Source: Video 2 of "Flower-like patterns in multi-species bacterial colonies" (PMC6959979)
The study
The authors grow mixtures of two bacterial species on soft nutrient agar and combine time-lapse imaging with mathematical models to ask how species with different motility affect each other's spread and the structure of the colony. Acinetobacter baylyi moves readily on soft surfaces by twitching and can kill other bacteria on contact through its Type VI secretion system; the Escherichia coli strain (MG1655) is almost non-motile on agar.

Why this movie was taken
To view part of a mixed colony at higher resolution than whole-plate imaging. A. baylyi expresses mCherry (red) and E. coli expresses mTFP (green). A droplet mixed at an initial 1:1 density ratio was placed on 10 mL LB agar (1% agar) over a base agar layer and filmed at 37 °C on an inverted epifluorescence microscope with a 4x objective. Single panel, two colours overlaid; straight seams suggest stitched fields. The printed clock runs from 11 h to 24 h, in text apparently after inoculation. No scale bar is given.

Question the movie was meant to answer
How are the two species distributed near the colony front, and how do the front and this distribution change over time?

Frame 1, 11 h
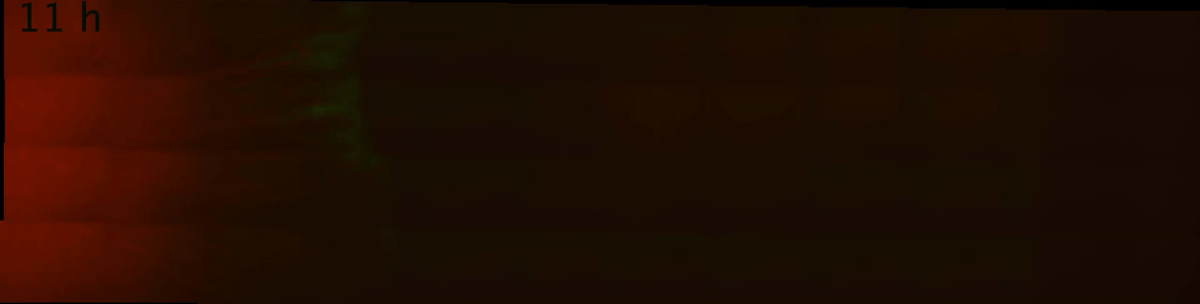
The mixed colony pairs a mover with a near-immobile partner. In *A. baylyi* generally, twitching works by extending type IV pili, attaching them and retracting them, which drags cells over wet agar; its Type VI secretion system can also stab and lyse neighbouring *E. coli* on contact. *E. coli* MG1655 on agar spreads mostly by growing and pushing, so any *E. coli* far from the inoculum was probably carried or shoved there by its partner. The movie asks where each species ends up as they expand together, and whether the slow one alters the front.

At 11 h the colony already has spatial structure. *A. baylyi* mCherry is strongest in the interior and falls off outward, as expected if cells are densest or the layer thickest there. *E. coli* mTFP is detectable mainly as a thin, patchy band along the leading edge, with streaks trailing inward roughly along the direction of spread, so *E. coli* has survived contact with its killer at least here. The streaks fit transport by the expanding *A. baylyi*, though local clonal growth could also contribute. The edge is already slightly uneven, and the agar ahead appears uncolonised. Weak interior mTFP could mean killing, dilution or masking by mCherry; one frame cannot separate these.

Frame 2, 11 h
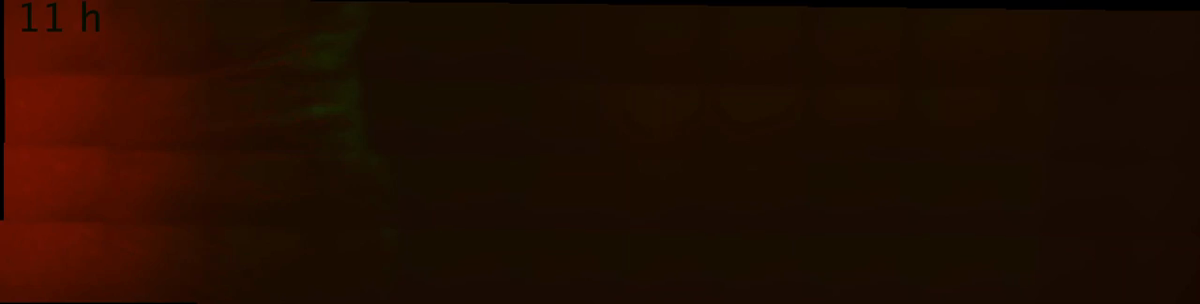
The system had no time to act between these two frames: both carry the 11 h stamp and match to within compression noise, so they are almost certainly one exposure shown twice. The unchanged *E. coli* band, its inward streaks and the *A. baylyi* mCherry gradient therefore say nothing about whether *A. baylyi* is twitching, whether *E. coli* is growing, or how either balances Type VI killing. They do confirm the layout already described, with *E. coli* mTFP near the edge and *A. baylyi* mCherry strongest in the interior. Whether the streaks are carried outward with the front or left behind can only be judged once a new image shows that the front has moved.

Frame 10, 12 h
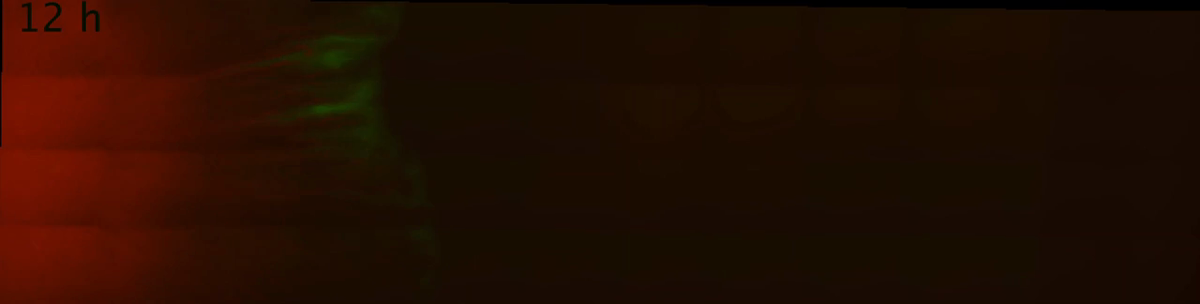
The colony has now expanded, and the front moves unevenly. The edge advances outward, but least where *E. coli* mTFP is strongest. *E. coli*-poor stretches to one side gain more ground, so the indentation deepens. One explanation is that dense, poorly motile *E. coli* obstructs twitching *A. baylyi*, but this is only a correlation so far, and local differences in *A. baylyi* density or agar wetness could also contribute.

*E. coli* mTFP brightens, so these cells have probably multiplied or accumulated faster than Type VI killing removes them, though reporter build-up could add to the signal. The brightest patches stay nearly in place as the edge moves slightly beyond them, suggesting local growth. Fainter mTFP also appears along the new edge, so some *E. coli* has probably been carried outward. Its streaks sharpen and alternate with *A. baylyi* mCherry, consistent with outward-moving lanes. Interior mCherry rises modestly, as expected if *A. baylyi* is still growing there.

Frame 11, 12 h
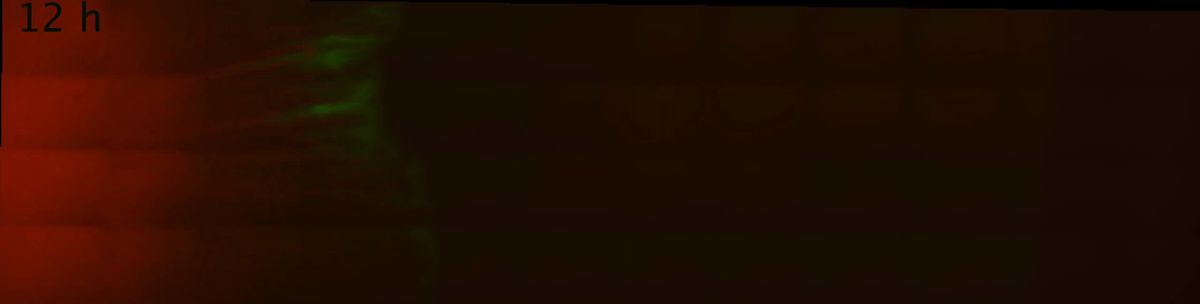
No biological change can be read from this pair, because both frames show the same 12 h image to within compression noise. The fixed indentation, *E. coli* patches and inward streaks therefore do not mean that *A. baylyi* has stalled, and steady *E. coli* mTFP is no evidence about Type VI killing or growth. Nor can this pair test whether dense *E. coli* obstructs its partner, since no part of the front had time to advance. That test needs the next new image, where obstruction predicts that the indentation keeps deepening beside the densest *E. coli*.

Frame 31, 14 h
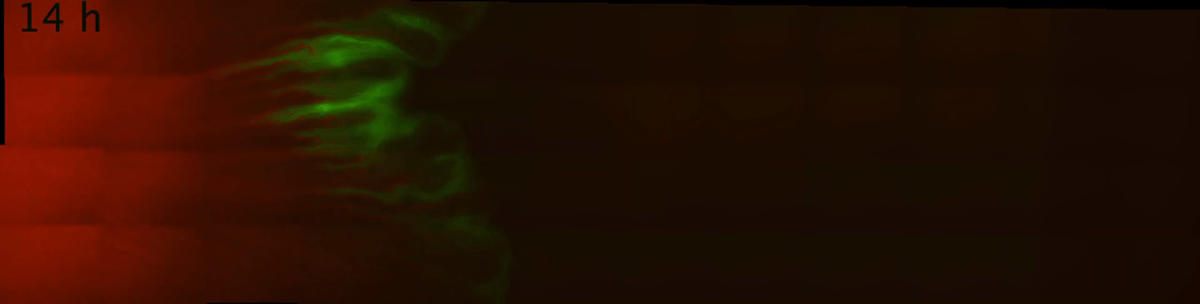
The front is breaking up into lobes. Over two hours its *E. coli*-poor stretches advanced nearly three times as far as the *E. coli*-dense stretch, deepening the indentation. This strengthens the obstruction idea: *A. baylyi* probably pushes out where few *E. coli* stand in its way, and *E. coli* swept aside collects between the bulges, slowing those points further. Pre-existing differences in *A. baylyi* density remain possible.

*E. coli* mTFP now outlines rounded bulges with dim interiors and curled rims, already forming at 13 h. Growth in place alone would hardly produce these, so *E. coli* is probably being displaced by its twitching partner. *A. baylyi* mCherry rises weakly just behind the rim in the *E. coli*-poor flank, but in the bulges beside the dense patch it is too faint to confirm that it fills them. The brightest older *E. coli* patches stay in place and brighten, consistent with growth outpacing Type VI killing, while thin mCherry strands now border their streaks.

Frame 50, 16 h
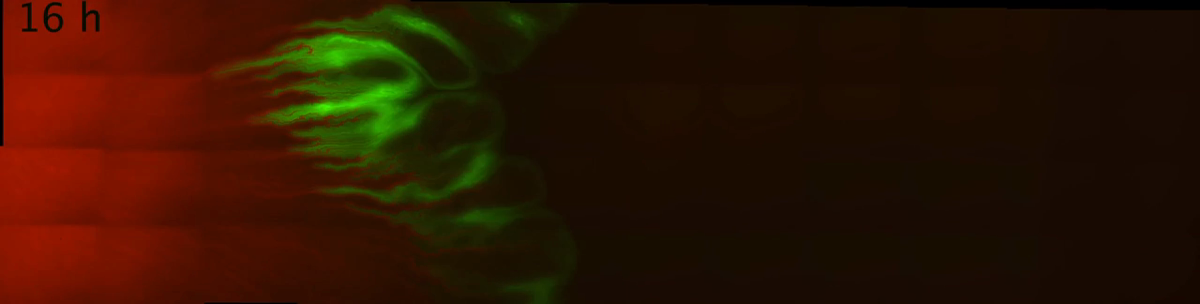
The front is now going around the dense *E. coli*. Rounded bulges on both sides of the stalled stretch swelled outward and nearly meet ahead of it, pinching the space between them into a narrow notch marked by a thin seam of *E. coli* mTFP. A new small lobe also arises between older ones. *A. baylyi* probably pushes out where *E. coli* is sparse, sweeping slow cells into rims and seams that thin as bulges stretch and set up the next clefts. Its mCherry is still too faint there to confirm this.

Behind the front, the pattern looks frozen. The bright *E. coli* patches, the *E. coli*-poor pocket and the inward streaks keep their places while mTFP brightens strongly, so growth there probably outpaces any Type VI killing, though reporter build-up may add to it. Sharper *A. baylyi* mCherry borders the streaks, so contact killing, if active, may be limited to these boundaries.

The indentation is narrowing rather than clearly deepening, so the obstruction appears local.

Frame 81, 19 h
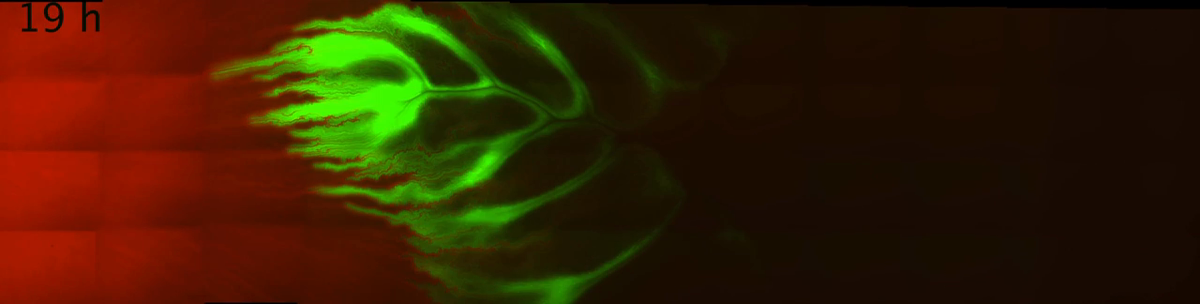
Lobes are now competing at the front, and the trails of *E. coli* left between them make a branching, petal-like pattern. The bulges flanking the stalled patch have met, turning the notch into a closed seam that runs outward. Some lobes have been cut off by faster neighbours, so their *E. coli* borders merge at Y-shaped junctions, while the survivors lengthen into petals. The leading lobes also speed up, gaining ground nearly twice as fast per hour as from 14 to 16 h. The clefts advance more slowly, so the indentation deepens again. The likely cause is *A. baylyi* spreading outward and sideways, sweeping slow *E. coli* against neighbouring lobes until it is trapped. *A. baylyi* mCherry now rises weakly in several established, *E. coli*-poor petals, which supports this, although the newest tips are still too faint to judge.

The older patches and seams hold position while their mTFP brightens, consistent with *E. coli* growing where it was deposited and outlasting any Type VI killing. The brightest patches now look saturated, so their growth cannot be compared. The newest rims are faint, as expected if they hold fewer or younger *E. coli*.

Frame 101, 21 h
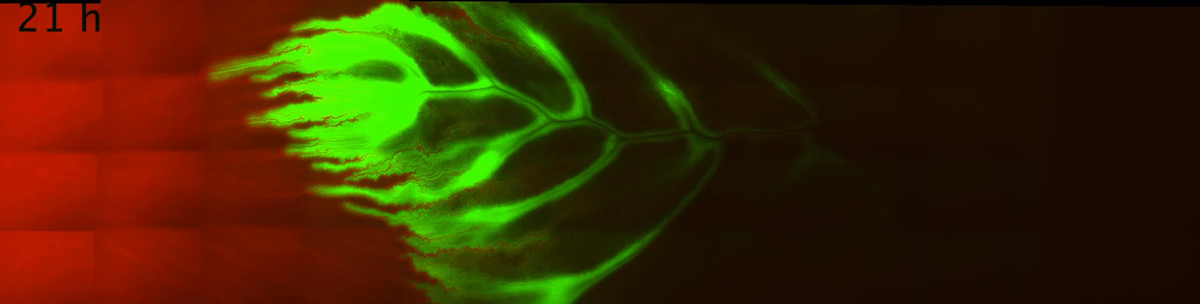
The lobes on either side of the original delay keep closing on each other like a zipper, so the point where they meet runs outward along a single central seam. From 20 to 21 h it gains clearly more ground than the lobe tips, so the indentation becomes shallower, and side branches on both flanks make a fishbone pattern. Each branch is probably a cleft whose *E. coli* was swept against the next lobe as *A. baylyi* spread outward and sideways. In the *E. coli*-poor flank, a faint rise of *A. baylyi* mCherry now moves out hour by hour with the front while mTFP behind it stays near background, direct evidence that *A. baylyi* fills these lobes.

A thin dark line splits much of the seam lengthwise, and mCherry dips there too. Each lobe probably brought its own *E. coli* rim, and the two abut with little mixing across a gap or groove.

*E. coli* laid down in faint outer rims at 19 h brightens without moving much, which supports growth after deposition outpacing any Type VI killing, although reporter maturation may contribute. Newly reached ground carries only about 60% of the mTFP that newly reached ground had at 16 to 18 h, so fewer *E. coli* are probably reaching the front.

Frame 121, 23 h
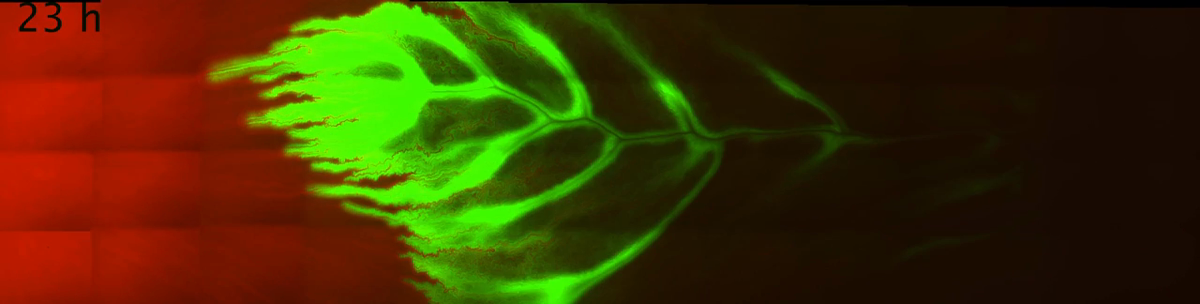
The front is still carrying *E. coli* outward while the pattern behind it sets. The junction that was the faint tip of the fishbone at 21 h shifts slightly outward by 22 h, then holds its place and brightens into a clear fork by 23 h, with a faint thread of the seam running on almost to the front. The old indentation is therefore nearly closed. Further out, faint *E. coli* patches at 22 h become elongated wisps at 23 h. The patch in line with the seam moves outward, whereas the wisps beside it extend ahead while their inner ends stay put. *A. baylyi* is probably sweeping some *E. coli* along and leaving the rest as trails, not yet gathered into closed rims. Its mCherry rises faintly in the lobes behind and among the wisps, which fits this, although single cells are not resolved.

In the older region, *E. coli* mTFP brightens within the bands and the dimmer areas between them, with little movement, again consistent with growth outpacing any killing. The thin, wavy *A. baylyi* strands persist in place, so the species' boundaries there appear largely stable; saturation makes the bands look wider.

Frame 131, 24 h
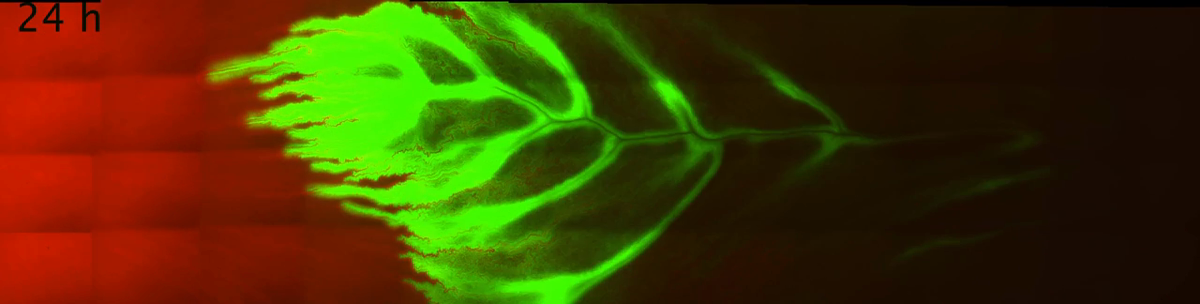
The front is still carrying *E. coli* outward while leaving part of it behind. The outer *E. coli* wisps lengthen at their leading ends, but their inner portions stay roughly in place and brighten. They therefore look like trails being laid down, with some cells swept on by *A. baylyi* and others probably stranded and multiplying. The patch in line with the central seam is now a bright hook farther out, and a continuous thread of mTFP links it to the fork, so the seam is still extending. A faint *E. coli* patch lies beyond the wisps, whose blunt ends fall at an image join, so their true tips cannot be placed. *A. baylyi* mCherry clearly rises in the *E. coli*-poor lobes behind the front, by more than mTFP does, so the likely pusher is there; at the very edge it remains marginal.

Behind the front, branches and junctions hold position while mTFP brightens modestly, again consistent with growth exceeding any Type VI killing, or with reporter build-up. The thin *A. baylyi* strands persist, and the dark line still divides the younger seam, so lobes and species still mix little there. In the oldest seam the line is lost as signal saturates. The final pattern thus largely records where the front left *E. coli*, later amplified by growth in place.

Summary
In this colony *A. baylyi* is probably the engine of spread and *E. coli* the passenger. *A. baylyi* is known to twitch over agar and kill on contact, while *E. coli* here mostly grows in place. At 11 h *E. coli* mTFP forms a faint, patchy band at a slightly uneven edge. From 12 to 14 h the front lags where *E. coli* is dense, its flanks gaining nearly three times as much ground. By 16 h the lobes curve around this obstacle, and by 19 h they have met beyond it. Their meeting point then runs outward along one central seam, with swept *E. coli* left as side branches, giving a fishbone by 21 h that extends to 24 h. The leading edge speeds up about twofold between 14–16 h and 18–21 h, and after 20 h the indentation nearly closes. Behind the front the pattern barely moves but brightens strongly, suggesting that growth outpaces killing there, though reporter build-up may add. In the dense patch mTFP climbs in nearly equal hourly steps from 13 to 18 h rather than exponentially, so growth is probably already limited there. The kymograph line lies just ahead of the 12 h edge: its bands appear as the front arrives at 13–14 h, then stay put and mostly saturate by about 20 h. Images repeat within each printed hour.

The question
The movie largely answers this. It clearly shows *E. coli*: patches and streaks near an uneven edge (11–12 h), rims and clefts between lobes (14–16 h), then a branching pattern left behind by the moving front (19–24 h). *A. baylyi* mCherry is strong in the interior and borders the *E. coli* streaks. It also rises faintly in *E. coli*-poor lobes in step with the passing front, so that species fills them; that it does the pushing is still inferred. The edge leaves the well-lit field by about 24 h. In a companion movie with the two species spotted apart (0.75% agar), the *A. baylyi* front stayed smooth away from *E. coli*. Lobes formed only after it met *E. coli*, and its flanks closed behind the spot along a similar branched seam. This supports local obstruction, but the *E. coli*-bearing sector did not fall behind overall. Nothing here tests killing.

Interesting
1. Side branches along the seam become about twice as widely spaced farther out. Lobes may coarsen as neighbours are cut off. *E. coli* also thins: newly reached ground carries about a third of the 16–18 h mTFP by 23 h. Or branches may form at a steady pace, roughly every 2 h, while the front speeds up. Low confidence in the cause, from one seam. Test by measuring spacing and front speed in many colonies across starting ratios.

2. A thin dark line divides much of the central seam, and mCherry dips there as well as mTFP. Two *E. coli* rims may abut across a gap or surface groove, with no sign of *A. baylyi* between them. The line is clear; its cause is uncertain. Test with confocal height imaging and differently labelled *E. coli*.

3. *E. coli* is nearly undetectable in the mCherry-rich interior, yet persists beyond a sharp, interdigitated boundary that hardly moves from 16 to 24 h; if anything, mTFP creeps inward. Early killing may have cleared mixed regions, while dense clusters survived because only their edges are exposed, as shown for *E. coli* attacked by *Vibrio cholerae* (PMC4619000). Dilution or masking could also explain the interior. Moderate confidence in the stable boundary, low in the cause. Test with a Type VI-deficient *A. baylyi*, a death stain and viable counts by region.

